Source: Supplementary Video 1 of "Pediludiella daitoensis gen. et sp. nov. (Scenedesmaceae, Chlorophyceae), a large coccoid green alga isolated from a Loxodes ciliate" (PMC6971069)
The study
The authors collected water and leaf debris from a freshwater pond on Minami Daito Island, Okinawa, Japan, and kept it as a crude culture with wheat grains. They looked for protists carrying green algae, isolated the algae from one such ciliate, and studied them by microscopy and rDNA sequencing.

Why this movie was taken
It documents the living host ciliate, which the authors assign to Loxodes sp. (Karyorelictea), from the crude culture. It is a single-panel colour light-microscope view. No stain or fluorescent marker is mentioned; the green bodies inside the ciliate are the algae, in their natural colour. The optics, frame interval, playback speed and scale are not stated, and no clock or scale bar is visible in the two frames seen. About half of the 551 frames are duplicates. Other small objects in the field are not identified in the paper.

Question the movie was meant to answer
What do the living ciliate's shape, movement and cell contents look like, including the algae, and which visible features could help identify it?

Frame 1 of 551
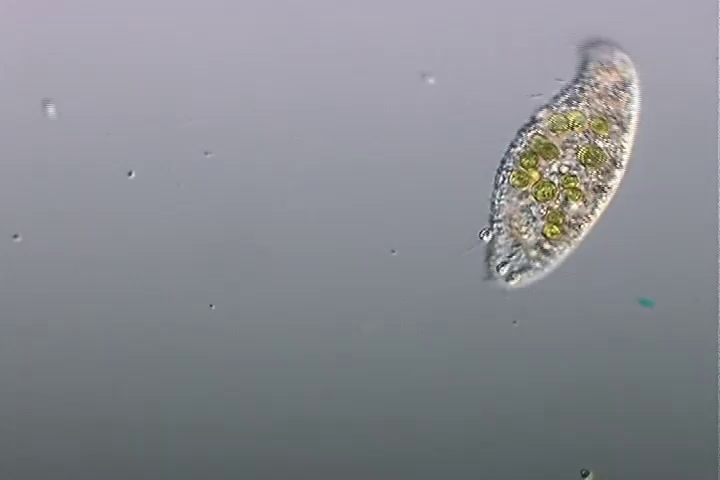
The system is a single ciliate carrying whole green algal cells in its cytoplasm. It has the flattened, leaf-like body and hooked, beak-like front end expected of *Loxodes*, the authors' assignment. In other *Loxodes*, cilia mainly on the right face drive gliding and swimming, and a slit-like mouth along the concave edge behind the beak takes in algae and other prey. Müller vesicles containing a dense mineral body serve as gravity sensors, and paired nuclei include macronuclei that do not divide. None of these can be identified with confidence here.

The host looks intact, with a smooth outline and densely granular cytoplasm. About a dozen rounded algae, their chlorophyll still strong, sit singly or in small groups through the mid-body, leaving the beak and tail largely free. Their good pigment suggests they are not heavily digested, but one frame cannot separate lasting symbionts from recent meals. The unequal sizes could reflect growth, different kinds of algae or different depths. Clear, refractile spheres near the tail may be vacuoles or attached particles; one sits just outside the cell edge.

The movie will test how this body bends and swims, and whether the algae shift with the cytoplasm. Direction of travel is not yet known.

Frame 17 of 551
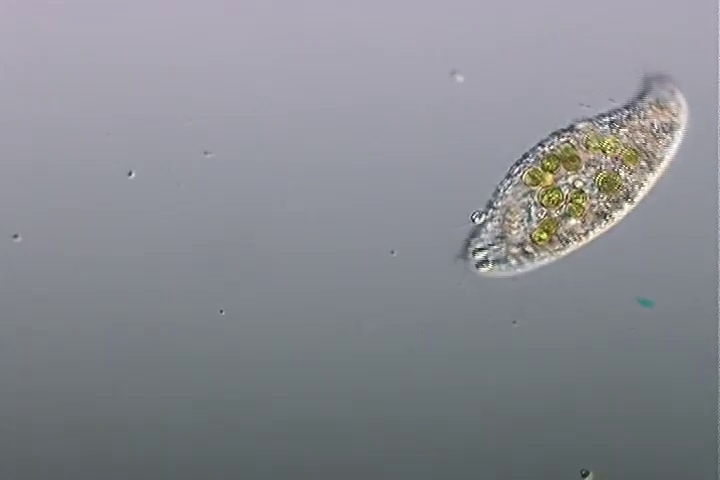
The ciliate is turning nearly on the spot. Its beak swings about 23° toward the convex side of the body while the tail sweeps the opposite way, and its middle shifts only a small fraction of a body length. Several particles nearby stay put, so the cell itself is turning. Uneven ciliary thrust along the body probably drives this, although the cilia are not resolved. The concave notch behind the beak keeps its form once uneven image scaling is allowed for, so no bending or rolling shows. This may be a reorientation before swimming, but no stimulus is evident.

The algae turn with the host and keep their neighbours, so no cytoplasmic streaming shows over this short interval. That fits algae held in dense cytoplasm, but does not separate symbionts from food. The refractile sphere outside the edge near the tail travels with the host, so it is probably attached. Two small rods beside the concave edge also keep pace, perhaps attached or carried in the ciliary flow.

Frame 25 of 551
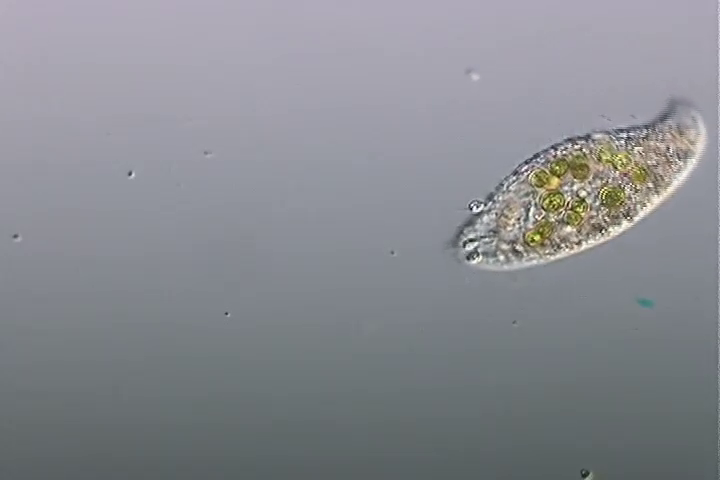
The ciliate keeps pivoting in the same sense, adding about 12° at a fairly even pace without switching to forward swimming. Its beak swings toward the convex side while its tail sweeps the other way. Such steady turning suggests sustained, unbalanced ciliary thrust rather than a brief jerk, though the beating itself is unresolved. The beak hook and the notch behind it hold their shape, so the cell turns as a stiff body.

The algae rotate through the same angle as the host and keep their spacing, so the mid-body cytoplasm is turning almost as a solid unit, again with no visible streaming. The two rods beside the concave edge hold their spacing and turn with the cell, which makes attachment more likely than free drift in ciliary flow. A particle farther off that edge shifts toward the host's front end, perhaps dragged by water the turning body stirs, but independent drift is possible. The refractile bodies near the tail show no clear filling or emptying.

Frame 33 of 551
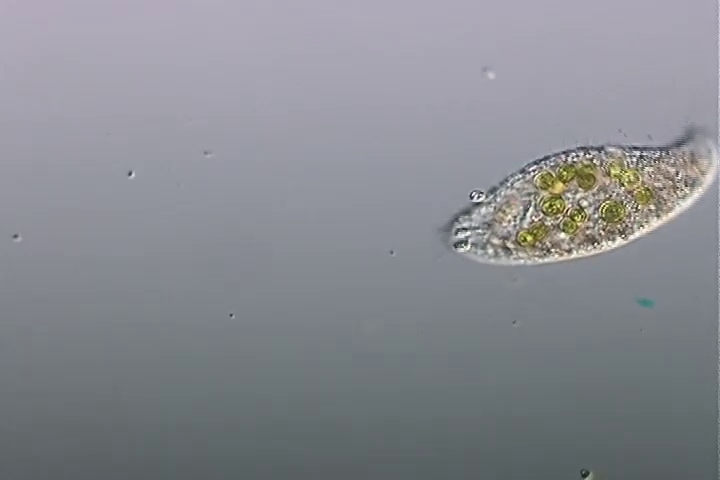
The ciliate keeps turning in the same sense, adding another 12° at a steady pace and still not swimming forward. Its beak travels roughly twice as far as its tail, in opposite directions, so the pivot lies behind mid-body, about two-thirds of the way back, among the rear algae. Such a pivot could arise if ciliary thrust is stronger toward the front or if the rear drags more, perhaps through contact with the glass; neither can be seen here. The beak now reaches the edge of the view, so its shape cannot be judged well.

The algae turn through the same angle and keep their spacing, so the cytoplasm still moves as one unit. The two rods and the sphere near the tail also turn with the host, strengthening the case for attachment.

The particle off the concave edge keeps drifting forward, but a distant one beyond the tail creeps the same way, against the expected swirl. That favours weak background flow over the stirring suggested earlier.

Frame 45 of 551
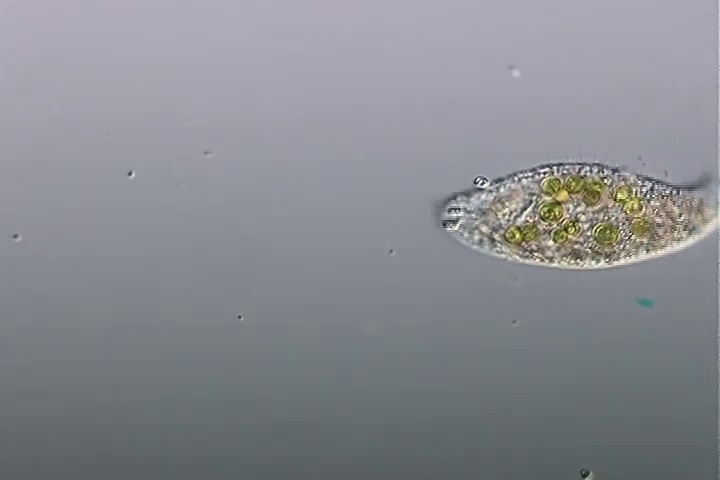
The ciliate keeps pivoting in the same sense, adding about 17° over a longer interval, so its pace per frame has barely changed and its total turn is now roughly 60°. The beak again travels about twice as far as the tail. The pivot remains in the rear third, with no forward swimming. Such persistence suggests steadily unequal ciliary thrust, rather than a brief avoidance-type turn, as the likely cause. A faint fringe of fine hairs now shows along the edge behind the beak and is probably cilia, but their beat cannot be followed.

The algae turn through the same angle and keep their spacing to within a few percent, and body width hardly changes. The cell is therefore neither bending strongly nor rolling, and the cytoplasm is not visibly streaming. The two rods and the sphere near the tail still travel as if fixed to the host. The beak is partly outside the view, so its shape cannot be judged.

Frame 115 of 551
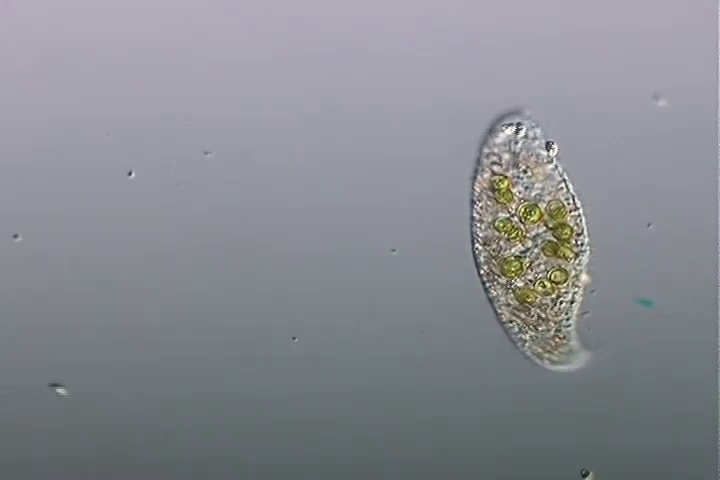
The ciliate keeps pivoting in the same sense, now by another 80-85°, for a total near 145°. The turn slows markedly, from about 1.4-1.5° per frame at first to about 1° by the end, while the pivot stays about two-thirds of the way back and no forward swimming begins. Unequal ciliary thrust therefore continues but is not constant. As it turns, the front end sweeps across a small flat speck, which shows through the body and stays exactly in place. The speck therefore lies outside the cell's plane, on glass or in the optics, and says nothing about feeding. The beak, now fully in view, is a clear, blunt hook free of algae.

The algae keep their neighbours, so no streaming shows. Body and array look shorter, but uneven image scaling accounts for this and their true proportions hold, so the cell is not contracting. A small pale bump becomes visible on the concave edge beside the front algae and turns with the cell; it could be an attached particle or something emerging from the surface. Free particles continue drifting together, supporting background flow.

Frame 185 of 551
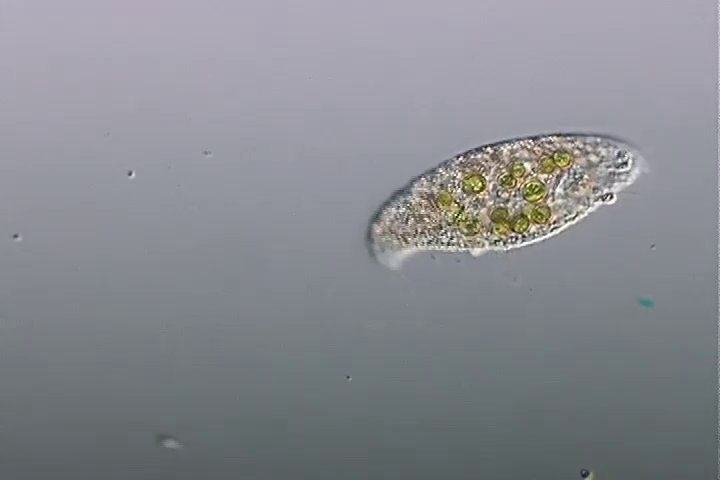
The ciliate is still pivoting the same way, beak toward its convex side, adding almost 80° for a total near 225°. The average pace is close to that of the previous equal interval, so the earlier slowing has not become a stop, and the pivot stays behind mid-body. A turn past half a circle, with little net travel, looks less like a brief reorientation before swimming and more like sustained circling, probably from persistently unequal ciliary thrust or drag at the rear. A few fine hairs now project beyond the tail. They are probably cilia, but their beat is not resolved.

The algae keep their neighbours and turn with the body, so there is still no visible streaming. Body and array keep their true length once uneven image scaling is allowed for. A pale, rounded area stands out more clearly behind the algae. It could be a vacuole or nucleus, and its clarity may depend on focus or on how the relief contrast falls at this heading. The two rods, the tail sphere and the pale bump on the concave edge remain with the host, the bump still low.

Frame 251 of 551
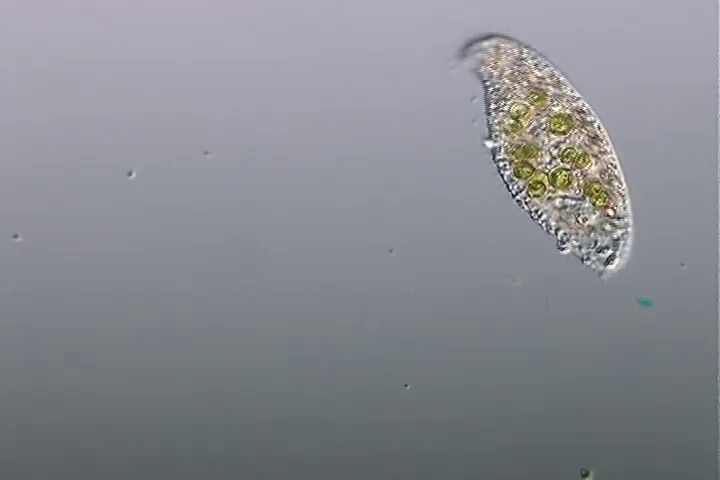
The ciliate is still circling almost on the spot, adding about 82° toward its convex side for a total near 310°. The beak again travels about twice as far as the tail, so persistently unequal ciliary thrust or rear drag remains likely. The turn is slightly faster than in the previous interval. The beak also sweeps off a small fixed particle without taking it up.

The pale bump on the concave edge beside the front algae now stands out from the outline as a small refractile knob at the same place. It may be leaving the cell or be a particle moving round the thin edge. In the tail, two refractile bodies shift against each other, from side by side to one behind the other, with one at the tip. They are therefore not locked in place like the algae, and could be vacuole contents or small organisms in or against the tail.

The algae keep their order, although the rear pair on the convex side now overlaps, perhaps through slight roll. The pale area behind them contains granules, making a vacuole somewhat more likely than a nucleus. Small beads line the rear concave edge, probably cortical granules, but they cannot be identified as Müller vesicles.

A small tumbling body curves out of view against the drift of other particles, so it is probably a separate swimmer.

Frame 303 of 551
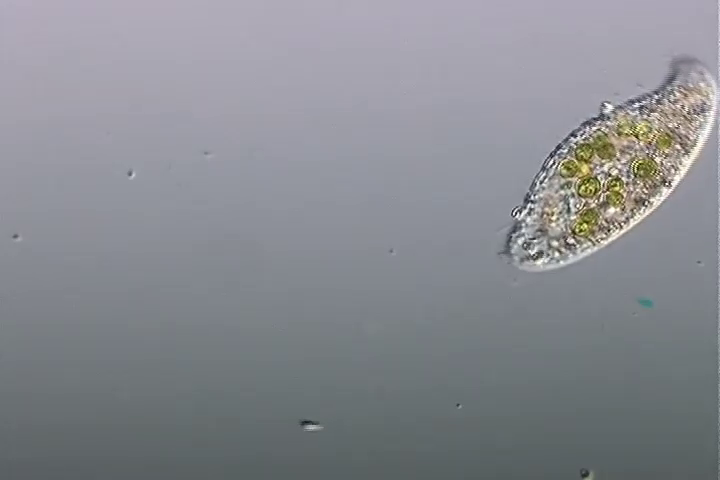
The ciliate has now completed a full circle almost in place, adding about 70° toward its convex side for a total near 380°. It passes its starting heading without pausing, reversing or swimming off, so sustained circling now explains the behaviour better than a single reorientation. Lasting front-rear imbalance in ciliary thrust, or drag at the rear, remains the likely cause: the beak still travels about twice as far as the tail. The turn is a little faster than before, even after allowing for uneven image scaling.

The knob on the concave edge rounds into a distinct refractile sphere standing outside the outline. At this same heading at the start no sphere stood there, so it has truly come out or moved to the edge, and a change of viewing angle alone cannot explain it. Its origin, expelled material or an attached particle, is not shown.

The algae keep their order, and the overlapping rear pair is distinguishable again, favouring slight tilt or focus change over real rearrangement. The yellowish body among the concave-side algae looks as it did at this heading at the start; it could be a food remnant, storage droplet or altered alga. Stiff hairs at the tail are probably cilia.

A small tumbling body enters on a curved path against the drift, supporting an independent swimmer.

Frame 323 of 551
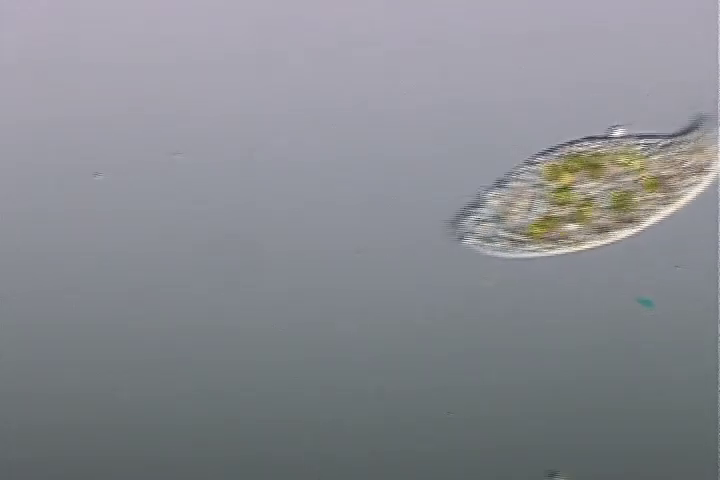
The ciliate keeps circling, adding about 26° toward its convex side for a total near 405°, so it has begun a second lap at much the same pace. Its late lurch is not swimming: particles that had been stationary jump the same way at the same moment, so the slide was almost certainly moved, probably to recentre the cell as its beak left the view. Once that shared jump is discounted, only the slow pivot remains, with no new ciliary response to explain.

Until motion blur hides detail, the algae, the yellowish body and the edge-bound spheres keep their places and turn with the host, again without visible streaming. The beak is cut off and cannot be judged.

The flat speck that the front end swept across earlier ignores the slide movement, so it lies in the optics rather than in the preparation. The tumbling body curves out of view and focus, as an independent swimmer would.

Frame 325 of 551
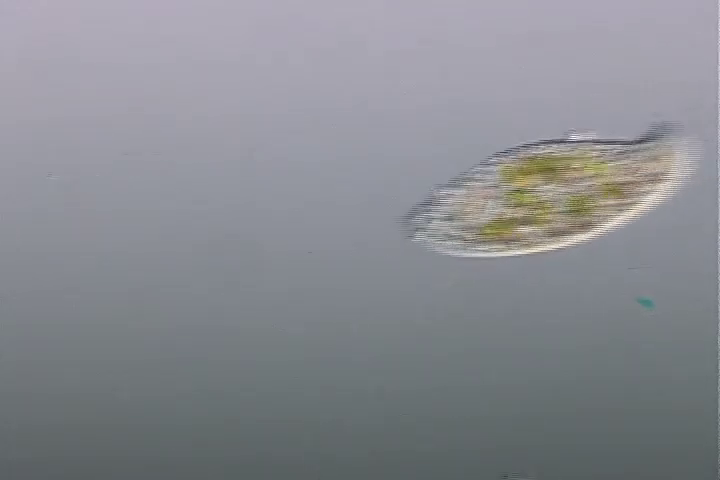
The ciliate is being carried by the slide, not swimming. Its body and the free particles on both sides slip tail-ward by nearly the same distance, with most of the shift late in the interval, while the speck in the optics stays fixed. Once that shared movement is removed, the cell has turned only 2-3° more, beak toward its convex side, so its slow circling appears to continue through the disturbance. Many ciliates answer mechanical jolts by changing their ciliary beat, but no stop, reversal or contraction shows here. The interval is too short to rule out a delayed response.

The algae, the yellowish body and the sphere on the concave edge keep their places relative to the host, suggesting that both the cytoplasmic contents and the attachment withstand the movement. The apparent streaking of the algae and softening of the beak are motion blur rather than deformation. The beak is back in view but still too smeared to judge.

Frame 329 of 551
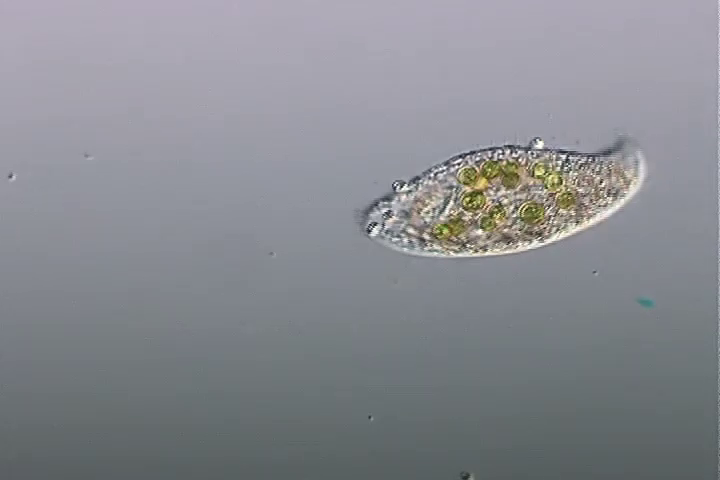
The ciliate keeps circling through the slide movement, without stopping, reversing or contracting. Its body slips tail-ward by almost the same distance as the free particles, in uneven steps, while the optical speck stays put; apart from that shared shift, it turns about 5-6° more toward its convex side. This matches its earlier pace, so its ciliary thrust was probably little changed by the disturbance, although only short-term effects can be judged.

The algae sharpen again as the motion blur lifts, each a separate rounded body in its former place, with the yellowish body still among those on the concave side. The host's cytoplasm has therefore held its arrangement. Several algae show a distinct rim, which could be a cell wall, the membrane or space around them, or an optical edge, so it does not establish symbiosis. The hooked beak is in view and not visibly deformed, fine hairs, probably cilia, line the concave edge, and both spheres remain attached there.

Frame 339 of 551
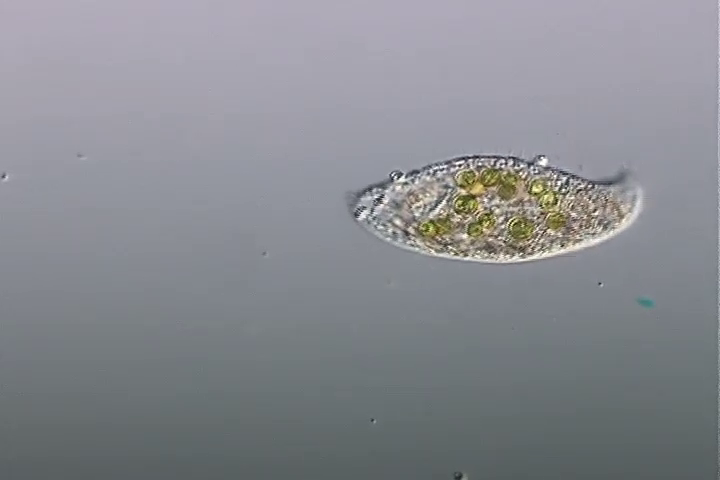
The ciliate keeps circling almost in place at its earlier pace, adding about 11-12° toward its convex side for a total near 425°. A small slide movement late in the interval carries the cell tail-ward along with the particles beyond its tail. With that removed, the beak has again travelled about twice as far as the tail, so the pivot stays behind mid-body. Resumption of the old rhythm without a delayed stop or reversal extends the case that the disturbance barely altered ciliary thrust.

The beak turns with the body and the notch behind it keeps its depth, so this is rigid rotation without bending. The algae, the yellowish body and the two edge-bound spheres keep their spacing to within a few percent, again with no visible streaming.

A particle off the convex side near the beak moves forward and away from the approaching front, unlike those beyond the tail. Water displaced by the turn, or a ciliary current, could push it, so local stirring may add to the background flow favoured earlier.

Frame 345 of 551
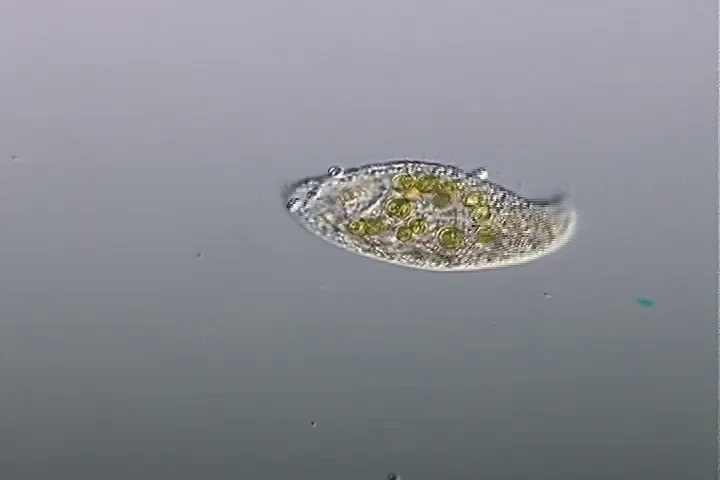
The ciliate keeps circling while the slide carries it tail-ward again, in uneven steps with most of the shift early. Once the movement shared with the free particles is removed, the cell has turned about 7-8° more toward its convex side, for a total near 433°. The pace is close to before and the pivot is still in the rear third, with no stop, reversal or contraction. Unequal ciliary thrust thus probably continues unchanged through repeated disturbance, although the beat remains unresolved.

The algae return from motion blur as the same rounded bodies in the same order, with the yellowish body and both edge-bound spheres in place, so neither cytoplasmic contents nor attachments have visibly shifted.

Apart from the slide movement, the particle off the convex side near the beak again moves forward and away from the advancing front, while those beyond the tail hardly shift among themselves. This strengthens the case for local water displacement or a ciliary current near the front, though one particle cannot distinguish the two.

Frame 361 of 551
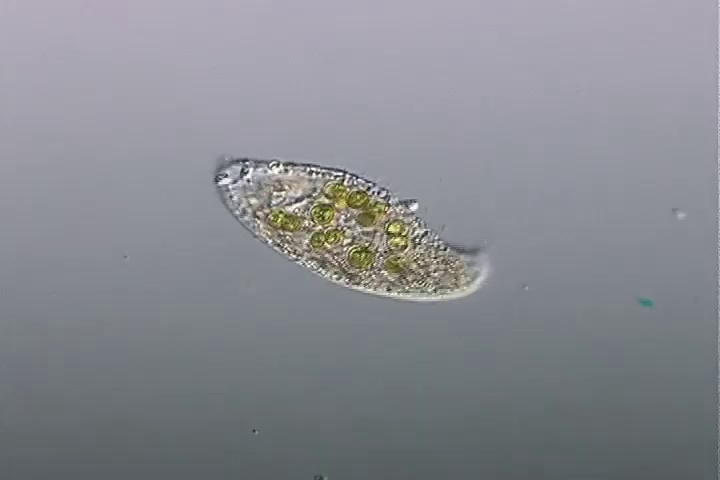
The ciliate keeps circling almost in place, turning another 20° toward its convex side for a total near 450°. Its pace is unchanged and the beak still outruns the tail about twofold. For most of the interval the free particles stay nearly still, so this is the cell's own rotation; a late slide movement then carries cell and particles tail-ward together. No stop, reversal or contraction follows, so unequal ciliary thrust probably continues.

The particle off the convex side slips well forward until it lies ahead of the beak, moving steadily before the slide moved. Others shift far less, favouring water displaced around the advancing front or a ciliary current over background flow.

The algae keep their order and, within a few percent, their spacing, again with no visible streaming. The outer of the two refractile bodies in the tail now lies right at the tip's edge, while the inner one stays put. The tail-side sphere on the concave edge now overlaps the outline instead of protruding, perhaps through a slight roll of the thin edge or a small slip of its attachment. A hazy body beyond the beak enters with the slide movement; whether it swims is unclear.

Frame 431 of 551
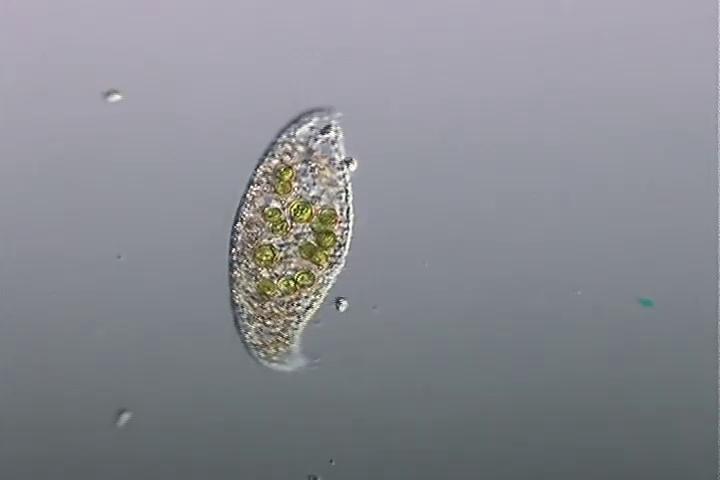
The ciliate loses two passengers while it keeps circling, adding about 74° toward its convex side for a total near 525°. The turn slows to about 1° per frame, and the beak still travels almost twice as far as the tail, so unequal thrust or rear drag remains the likely cause.

The first is the outer of the two refractile bodies present in the tail since the start. It pushes past the tail tip, hangs there with a hair-like thread beside it, then darts off about a tenth of a host length in a few frames and wanders under its own power. No arrival from outside was seen, so this is a small swimmer leaving the tail, either from inside the host or from against its surface. It is not inert waste. The other body stays in the tail.

The second is the sphere nearer the beak, which slips forward along the concave edge until a clear gap opens, yet still follows the cell; a fine tether, cilia or entrained water could hold it. The tail-side sphere protrudes again at nearly its former place, favouring slight roll over slippage.

The algae keep their order, with no visible streaming. A large central one shows internal partitions, perhaps chloroplast lobes or daughter cells, but division is not seen.

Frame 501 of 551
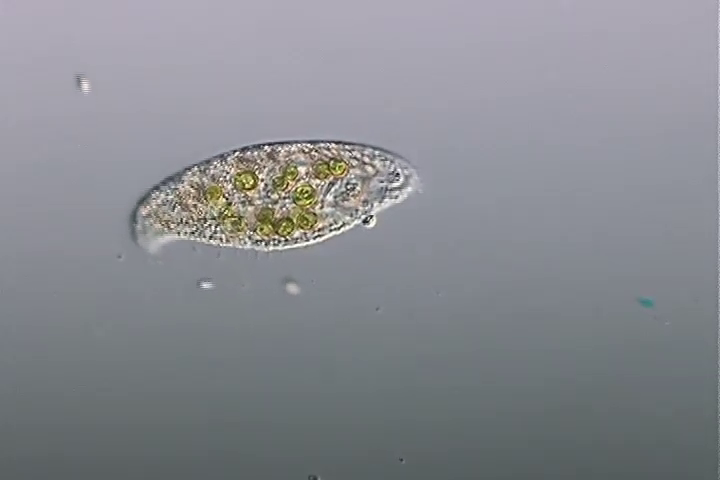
The ciliate keeps circling at an even but slower pace, adding about 68° toward its convex side for a total near 595°. It turns roughly 15% more slowly than through the same headings on its first lap. Its beak still travels almost twice as far as its tail, so lasting unequal thrust or rear drag remains likely.

The sphere nearer the beak no longer follows the host. It comes to stay roughly where it is, wobbling and losing focus, while the concave edge turns away and the gap widens. That weakens the earlier tether idea and favours a loosely held particle or small organism now free. The tail-side sphere stays at the edge. The swimmer that left the tail keeps wandering on a curved path nearby.

A small tumbling body approaches the beak, slows beside its tip, then passes along the concave side uneaten. It may be swimming or riding the ciliary current; other *Loxodes* feed along this edge, but no capture shows.

The algae keep their order, without visible streaming. The large central alga retains its internal partitions and does not divide. Fine hairs, probably cilia, fringe the concave edge.

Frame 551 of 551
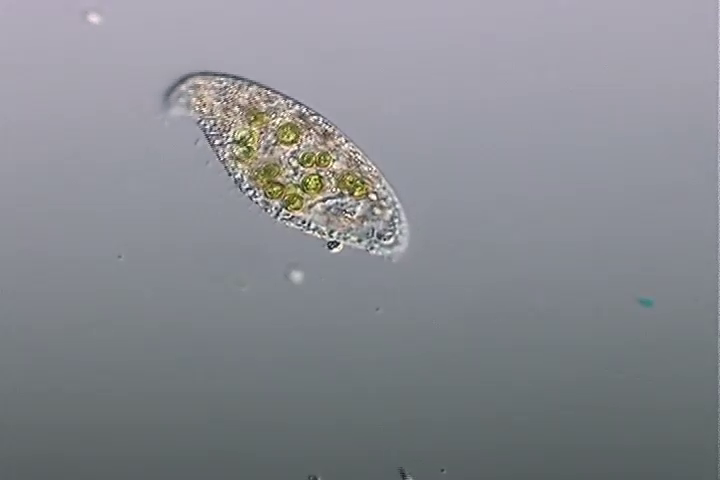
The ciliate is still circling almost in place as the movie ends, adding about 50° toward its convex side for a total near 645°, or about one and three-quarter laps. Its pace matches the previous interval but is about 15-20% slower than at the same headings on the first lap. Its beak still outruns its tail about twofold, so unequal thrust or rear drag, perhaps weakening a little, remains the best explanation.

The small body that passed the beak curves steadily away while the detached sphere nearby barely moves, showing that it swims by itself rather than riding the ciliary current. The host takes in neither, and the sphere now looks like a passive particle. The tail-side sphere stays attached.

The algae keep their order and their pigment, with no visible streaming, division or digestion, so the movie cannot decide between symbionts and food. The pale area behind them again shows a curved border, as it did at this heading a lap earlier, so this is how the relief contrast falls rather than a vacuole changing shape. The flat body and hooked beak fit *Loxodes*, but nuclei and Müller vesicles remain unidentified.

